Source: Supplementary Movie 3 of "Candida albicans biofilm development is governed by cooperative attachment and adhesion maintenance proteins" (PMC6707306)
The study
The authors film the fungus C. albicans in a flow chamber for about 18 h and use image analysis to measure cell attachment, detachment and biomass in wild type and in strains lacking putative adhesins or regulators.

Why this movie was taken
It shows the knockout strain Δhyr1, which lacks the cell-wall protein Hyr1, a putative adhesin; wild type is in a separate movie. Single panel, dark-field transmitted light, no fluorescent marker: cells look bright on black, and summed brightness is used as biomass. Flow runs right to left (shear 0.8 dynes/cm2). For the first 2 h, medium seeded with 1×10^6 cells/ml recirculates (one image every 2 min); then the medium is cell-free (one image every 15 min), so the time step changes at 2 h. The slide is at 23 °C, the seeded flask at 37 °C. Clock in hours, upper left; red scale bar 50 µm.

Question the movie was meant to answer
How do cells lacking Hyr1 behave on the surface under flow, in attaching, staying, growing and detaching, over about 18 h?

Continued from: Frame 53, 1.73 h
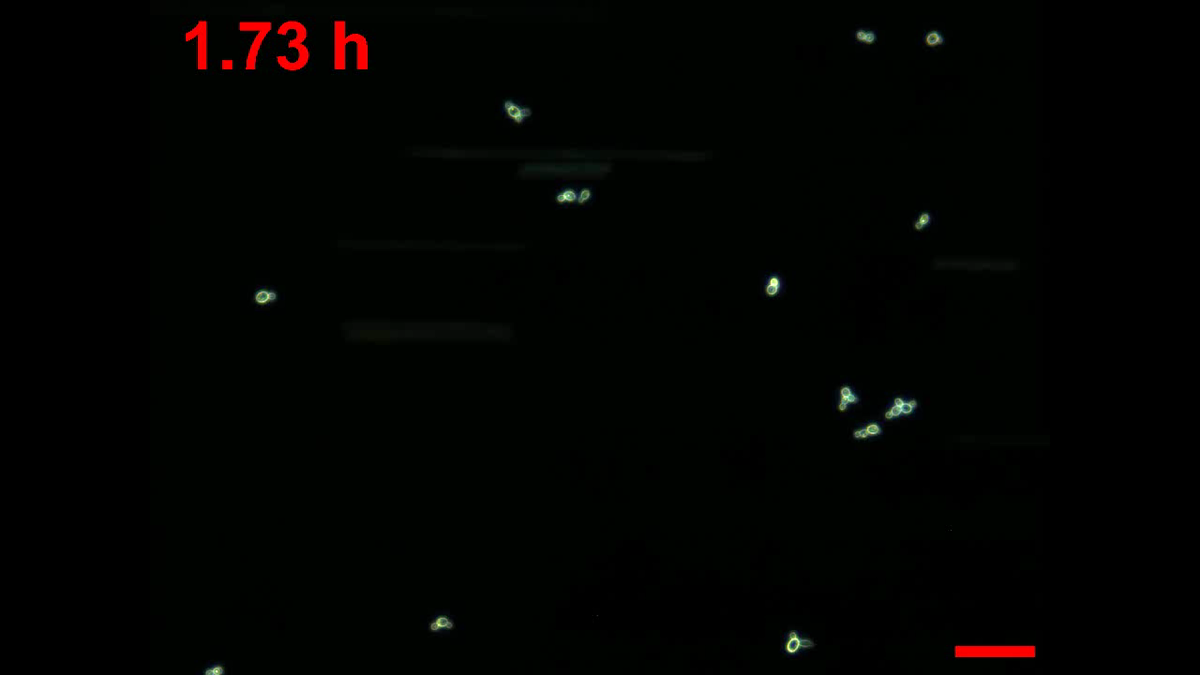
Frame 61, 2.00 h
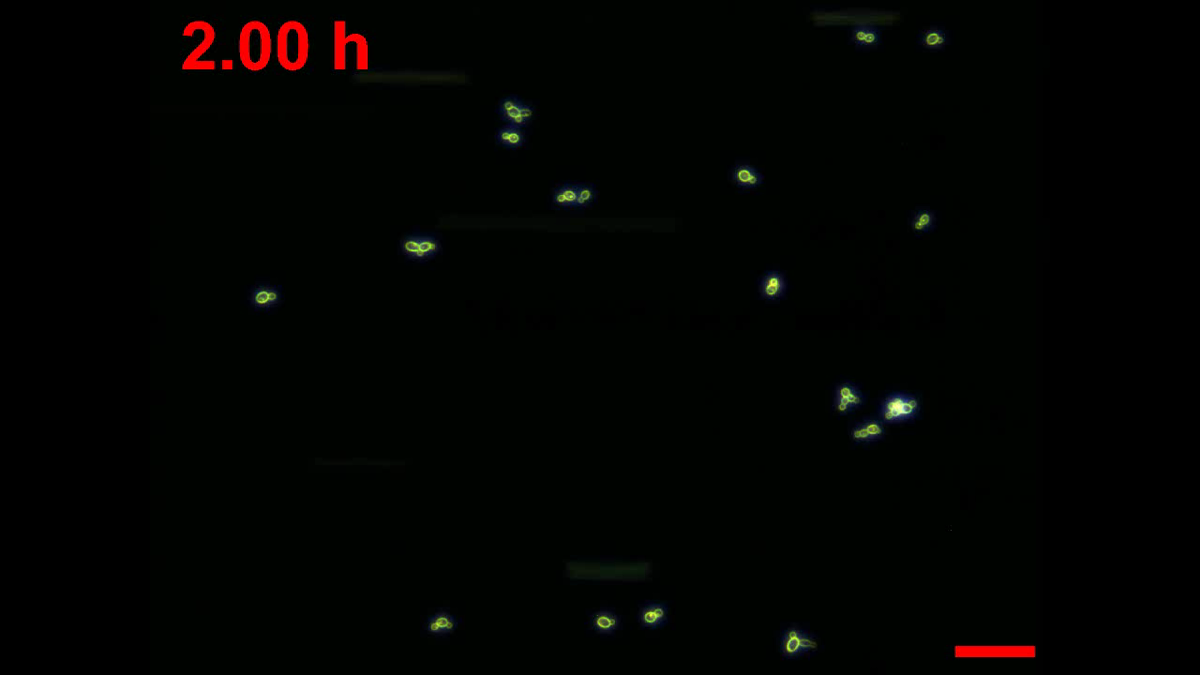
Recruitment from the flow is still building the Δhyr1 population at the end of seeding: attached cells or clumps rose from 14 to 18, with five arrivals on the surface and one loss at the lower margin. Three arrivals appeared only by 2.00 h, so their retention is untested; most are already budded. Suspended cells still streak past, so the supply has not yet cleared.

One original cluster became abruptly brighter by 1.87 h and has stayed so for about 8 min, probably because a cell lodged on top and scatters more light. This suggests cell-to-cell capture can outlast the earlier brief case without Hyr1.

A budded yeast that settled beside the long-held yeast by 1.77 h swung into line with the flow by 1.90 h but stayed put, again suggesting drag turning a cell about a small anchor. The possible germ tube lengthened by about 1–2 µm in these 16 min, a slow, steady extension that began before the image changed and favours a living, elongating outgrowth. Crisper outlines at 2.00 h probably reflect changed imaging, so brightness there cannot measure growth.

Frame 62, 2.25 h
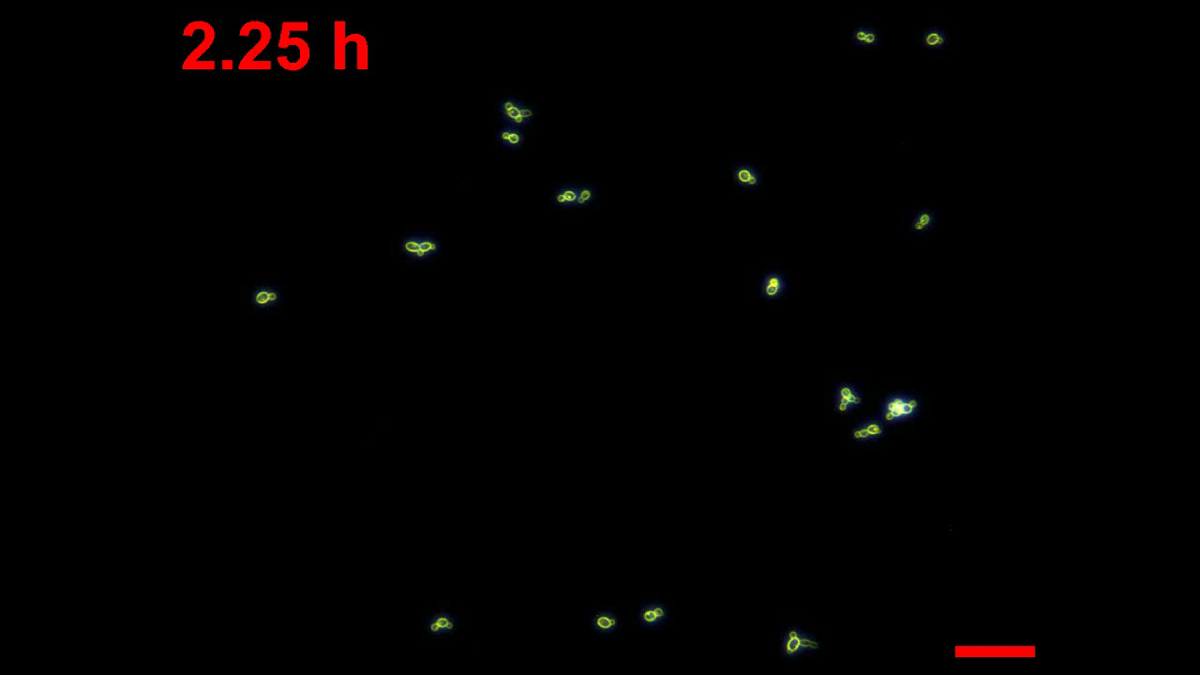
The Δhyr1 population has moved from recruitment to retention. All 18 attached cells or clumps are still in place after 15 min, with none added, and the suspended-cell streaks seen at 2.00 h are gone, as expected once cell-free medium replaces the seeded culture. The three newest arrivals have now passed their first 15 min, and the bright cluster has kept its extra brightness, so its probable captured cell has held for over 20 min. The weakest binders may already have been swept away, leaving cells whose other wall proteins or nonspecific contacts resist this shear without Hyr1. Brief visits between these widely spaced images would go unseen.

The tapered projection on the cell near the lower margin appears about 1–2 µm longer. That would suit a germ tube extending slowly at 23 °C, but it is close to the limit of detection. Bud sizes barely changed, so growth has not yet replaced arrival as a clear source of biomass.

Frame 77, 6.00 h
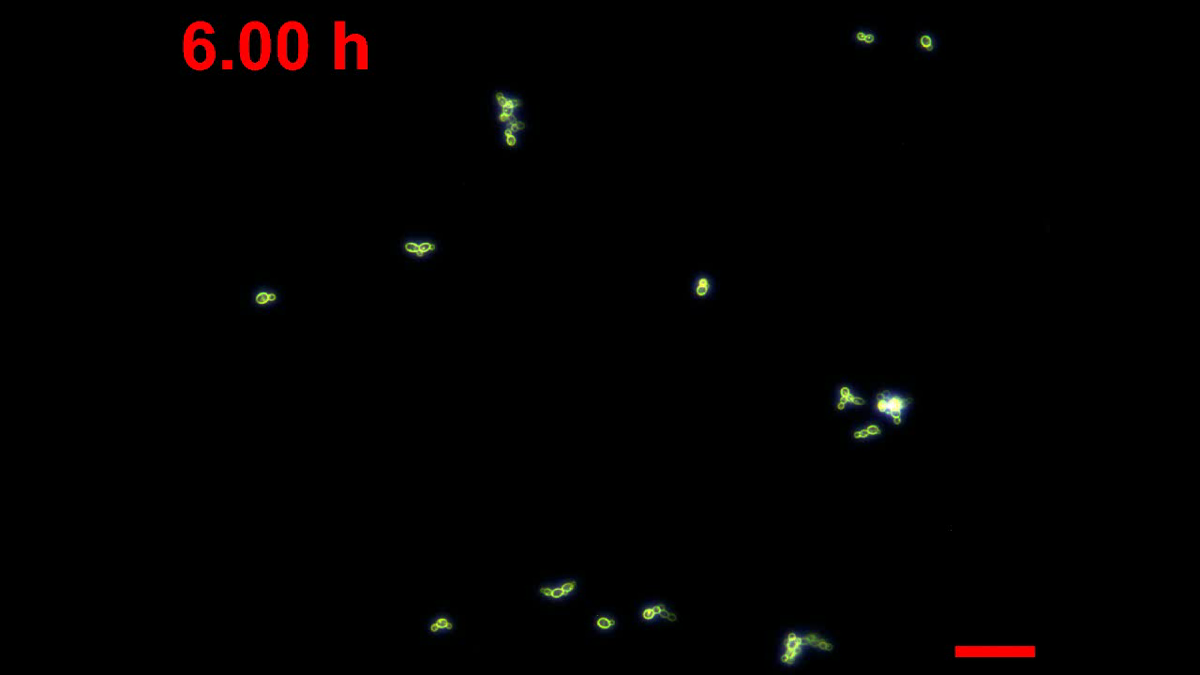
Δhyr1 cells are now both growing and being lost, so holding for hours does not guarantee staying. By 2.50 h one budded yeast, probably the same individual, had slipped about 45 µm straight downstream and re-anchored, and it has held since. Four others detached after 4.00 h, which corrects my suggestion that the weakest binders had already gone. Drag probably kept breaking bonds, and I see no sign that growth preceded these losses. A multicellular chain settled after 5.75 h, too suddenly for growth; it was probably shed upstream and recaptured.

Growth is patchy. The tapered cell near the lower margin lengthened its projection and gained cells around its base and along it, supporting filamentation, either hyphal or pseudohyphal. A nearby yeast extended an elongated chain, and growth and reorientation joined two neighbouring groups. The bright cluster also enlarged, though capture may contribute. Several yeasts, however, show almost no bud growth in nearly 4 h; they may be dormant or dead. Wild type is needed to implicate Hyr1.

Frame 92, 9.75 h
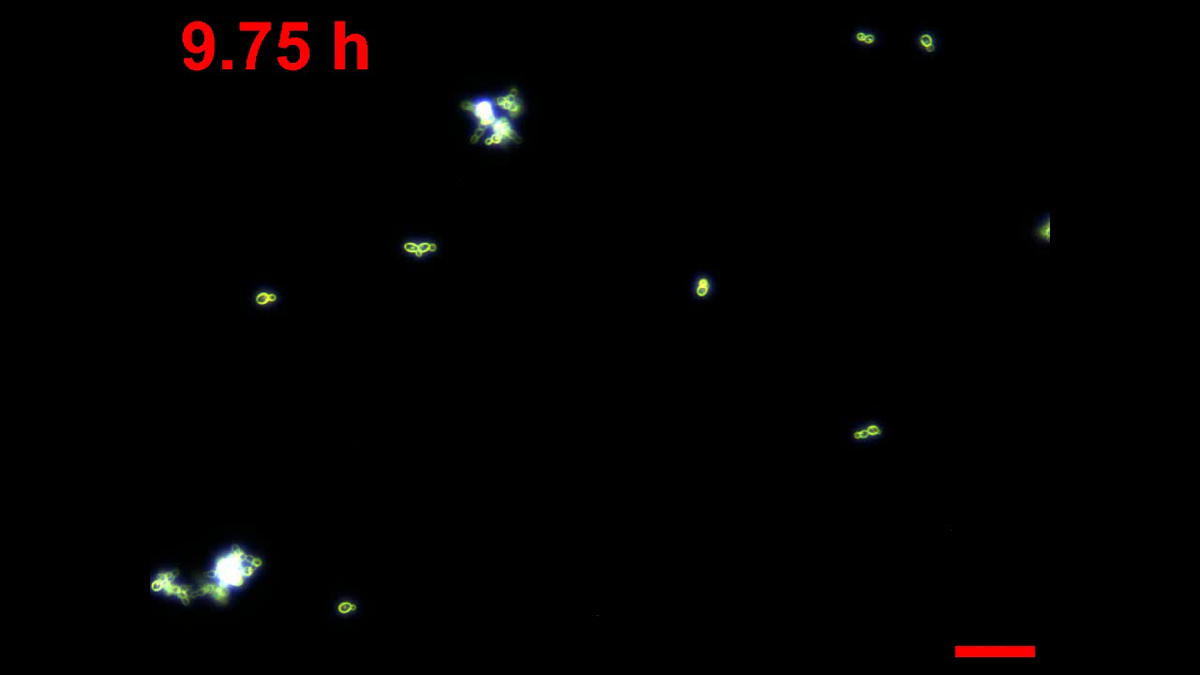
Biomass in Δhyr1 is now concentrating in fewer, larger aggregates, as growth competes with loss in large steps. The bright cluster was gone by 6.25 h. Between 7.00 and 7.25 h all five attached groups near the lower margin vanished together, while cells elsewhere held. A large aggregate, a branched chain and a budded yeast appeared downstream in the same 15 min, too suddenly for growth. A mass rolling through probably dislodged the five, and some may have re-anchored, but the images miss the transit.

The aggregates then grew: the original upper cluster thickened and put out radiating chains, and the resettled chain and aggregate extended until they nearly met. A mass at the upstream edge also spread gradually into view.

Growth does not secure attachment. The three-lobed group had been lengthening before it detached between 9.25 and 9.50 h, so my earlier finding that growth did not precede losses no longer holds generally. Drag probably increases with size faster than anchorage. Six small groups of yeast, offering less drag, held with almost no growth.

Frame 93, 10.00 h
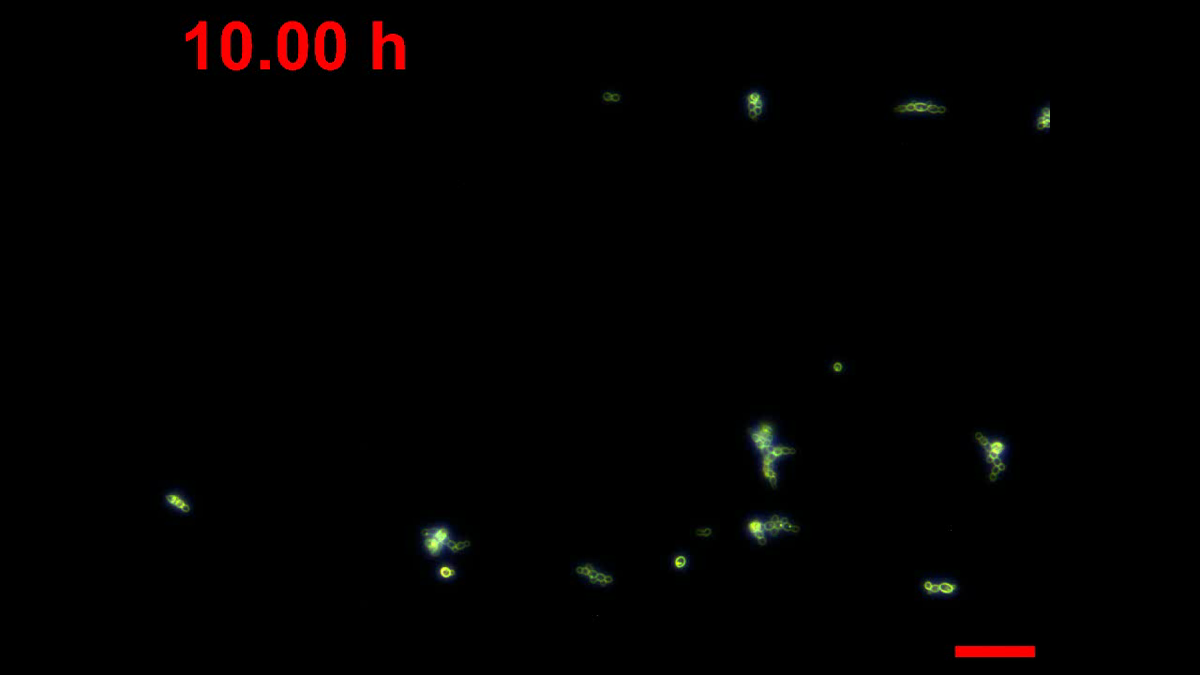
The Δhyr1 population in view has been replaced almost completely within 15 min. None of the roughly eleven groups from 9.75 h can be matched in place, from the two large aggregates to small yeast groups that had held for hours. About fifteen others now lie elsewhere, including branched chains of many cells, far too developed to have grown in that time.

Shear acting on single bonds should not release large and small groups together. A passing bubble or flow surge could strip the surface and leave fragments shed here or upstream. Alternatively, the stage may have moved to another field, although no simple shift aligns the groups. The images miss the transition, so this is not clear evidence of weak adhesion without Hyr1.

If it was a true sweep, small size no longer protects cells, and the concentration into fewer, larger aggregates I described was reversed. The new groups are mostly short chains of rounded or oval cells, with no long hyphae, and their retention is untested.

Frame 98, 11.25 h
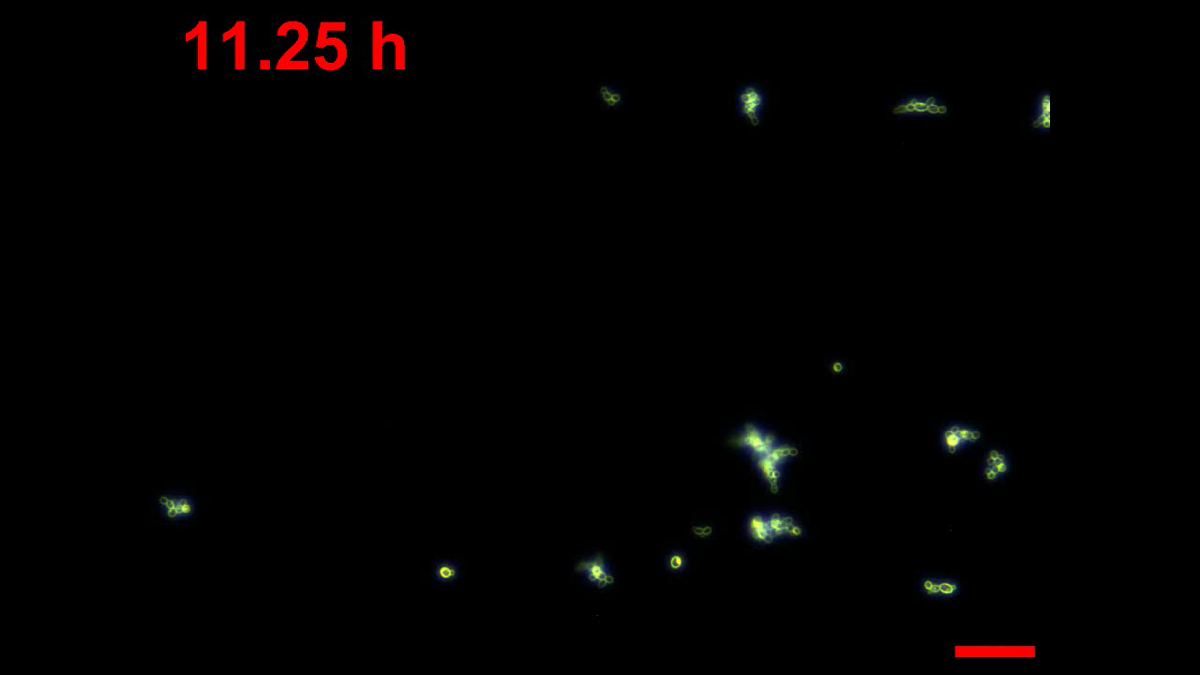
The Δhyr1 groups are mostly holding and growing, while the larger aggregates move or break. Fourteen of the fifteen groups kept at least part of themselves in place for 75 min. The exception, a large aggregate, was about 70 µm downstream by 10.25 h with its tail now pointing downstream, so it probably rolled and re-anchored. It was gone by 10.75 h, yet the budded yeast that had been beside it never moved, which fits drag on bulk outweighing anchorage.

By 11.00 h the branched chain near the upstream edge had split: a piece carrying its bright cell now sits roughly 25 µm downstream, the rest stayed. Cell-cell links can therefore fail before surface bonds, and fragments can reseed.

A yeast pair became about four cells and a downstream chain also gained cells, but several yeasts stayed unchanged. Blurred parts of two groups probably rise off the surface into faster flow. Firm holding does not show how long these groups had been in place, because recaptured cells may anchor as firmly as long-settled ones, so it cannot separate a changed field from a sweep at 10.00 h.

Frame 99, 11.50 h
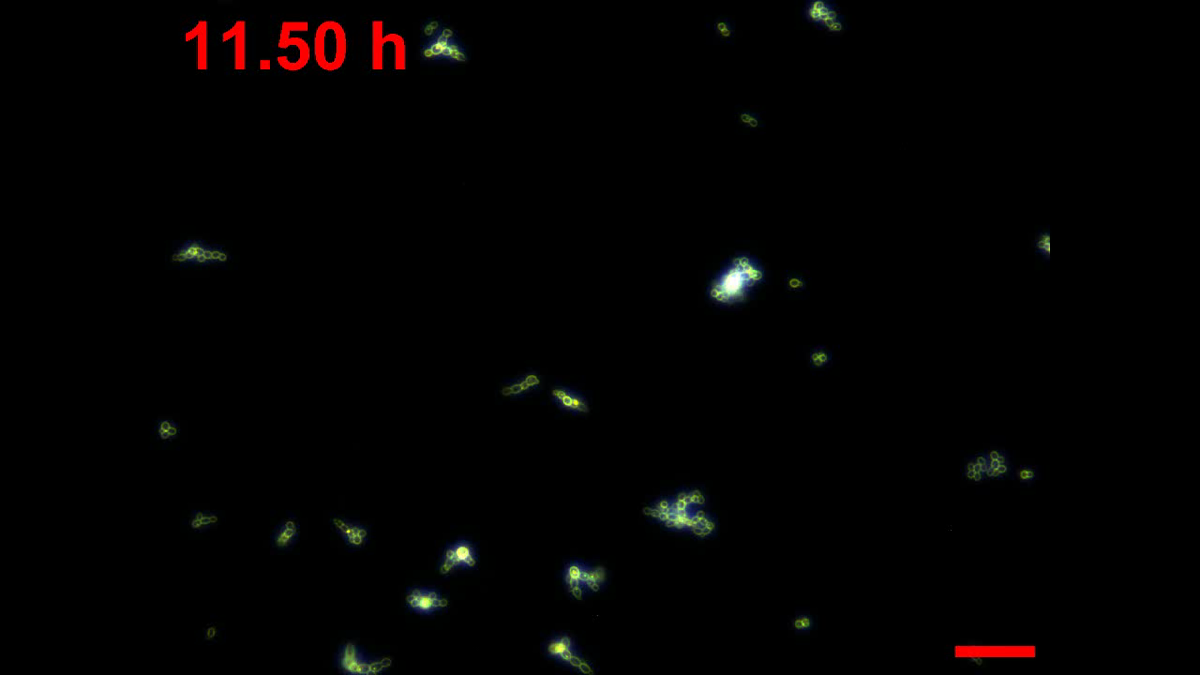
The Δhyr1 groups in view have been almost entirely replaced within 15 min for the second time. At most one survives: a rounded cluster near the upstream edge lies where a similar one was and matches part of its outline, so it may be the same cells rearranged, or a chance overlap. About 26 groups now lie on the surface, against 15, many with more cells than budding could add so quickly.

More groups do not rule out a sweep. In the wild-type movie of this study, comparable 15-min replacements strip many groups and resettle others while some stay exactly in place, and the number of groups may stay level or even rise. Flow can therefore remove and reseed together. A changed field also remains possible, here and at 10.00 h, because too little stayed put to fix the position, so neither count should enter the biomass balance as clean loss or gain.

Most cells are rounded or oval, in small clumps, chains and one flat group of roughly 25, probably spread by budding along the surface. A few chains have elongated cells, but no long hyphae or entangled mat are visible. Wild type at this time is also mainly yeast-like, so the lack of hyphae does not point to missing Hyr1.

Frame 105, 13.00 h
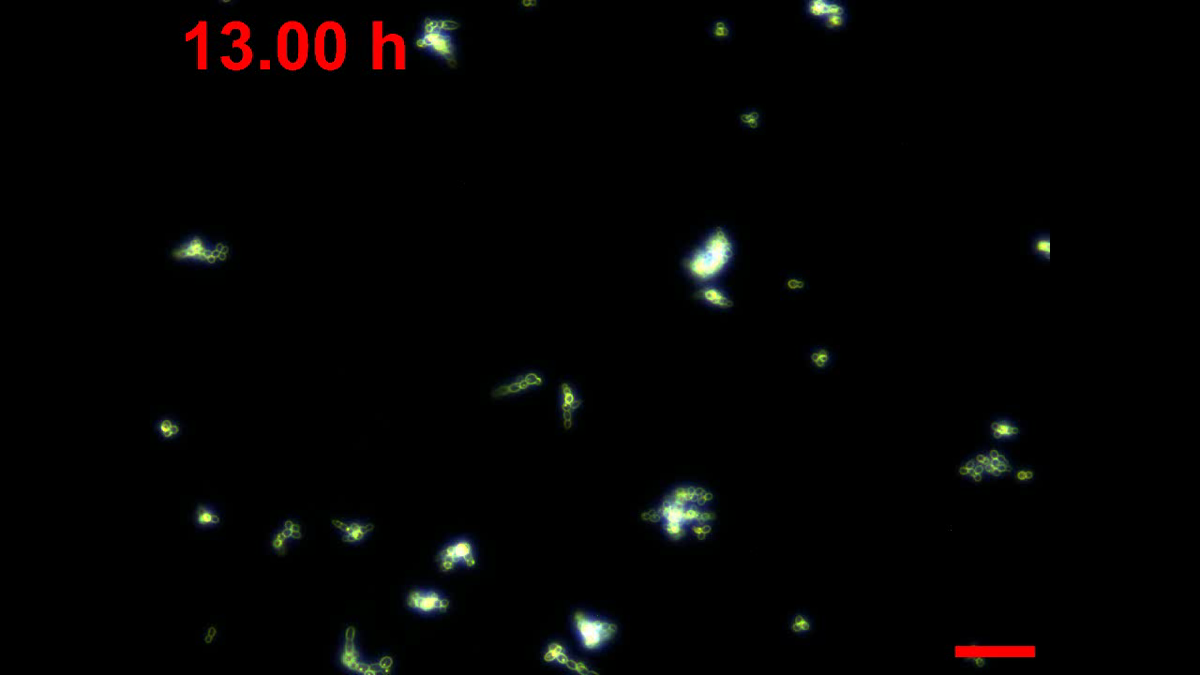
Δhyr1 cells are now gaining biomass on this surface by both budding and recapture, while loss is modest. Almost all of the groups held for 90 min, and even small ones grew: several yeast pairs became clusters of three or four cells, and single yeasts gained or enlarged buds. The idle yeasts I noted in earlier views are therefore not typical of all small groups.

One branched group detached between 11.75 and 12.00 h. By 12.50 h a large aggregate and a small clump had appeared too suddenly for growth, probably shed upstream and recaptured; both have since held for 30 min.

The brightest aggregate moved about 15 µm, mainly downstream and partly across the flow, by 12.75 h. A small piece now lies beside it, probably left behind as the body broke away and re-anchored. Meanwhile a short chain turned gradually about a central cell, its lengthening upstream arm perhaps giving drag more leverage. Some elongated cells suggest pseudohyphal growth, but no long hyphae are visible.

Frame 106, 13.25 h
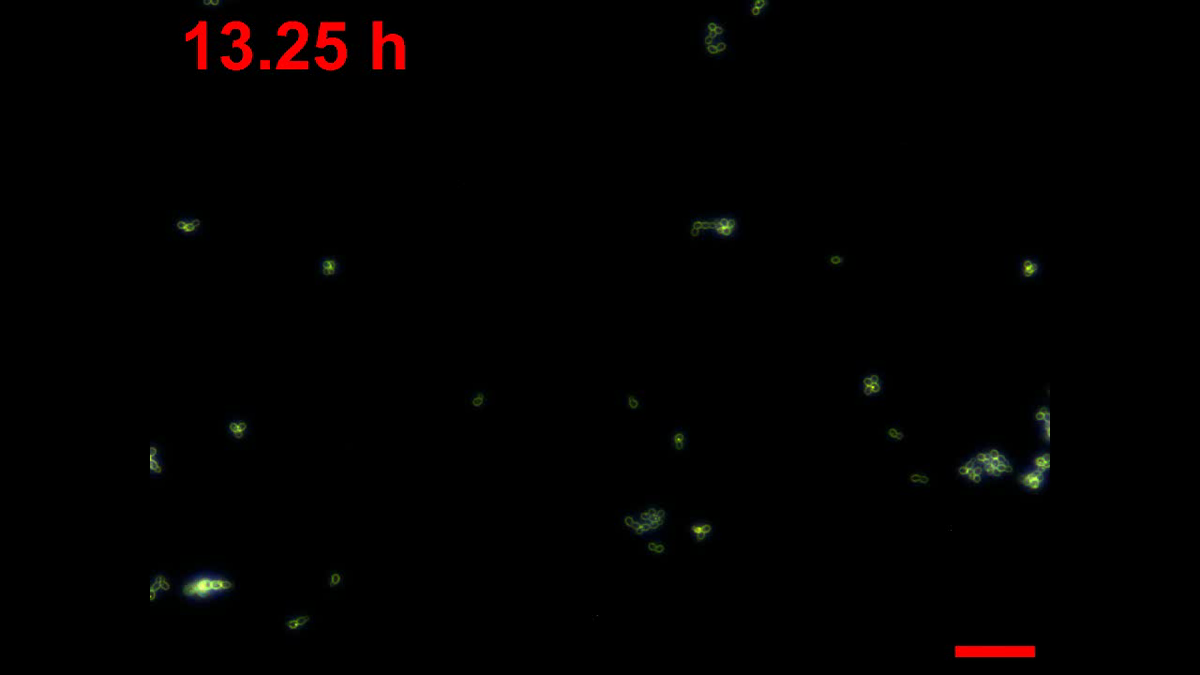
About three-quarters of the Δhyr1 biomass was stripped from this surface within 15 min, and this time the field clearly did not move. The flat group of roughly 20 cells near the upstream edge kept its place and outline, as did a three-cell clump that had touched the large branched aggregate, while that aggregate and almost every other group disappeared. The flat group probably held because many cells contact the surface and little rises into the flow. Small size alone gave no protection, since several yeast clumps vanished too. So abrupt and widespread a loss suggests a passing bubble or flow surge.

About two dozen groups now lie elsewhere, mostly budded yeasts and small clumps, too developed to be new growth. They were probably shed upstream or broken from aggregates, then recaptured. The number of groups therefore hardly fell although biomass did.

Real sweeps are now also the likelier reading at 10.00 and 11.50 h, though those steps left too little in place to prove it. Abrupt replacement with survivors fixed in place also occurs in the wild-type movie, so such sweeps do not require loss of Hyr1. Whether its loss makes them more severe cannot be told from one movie of each strain.

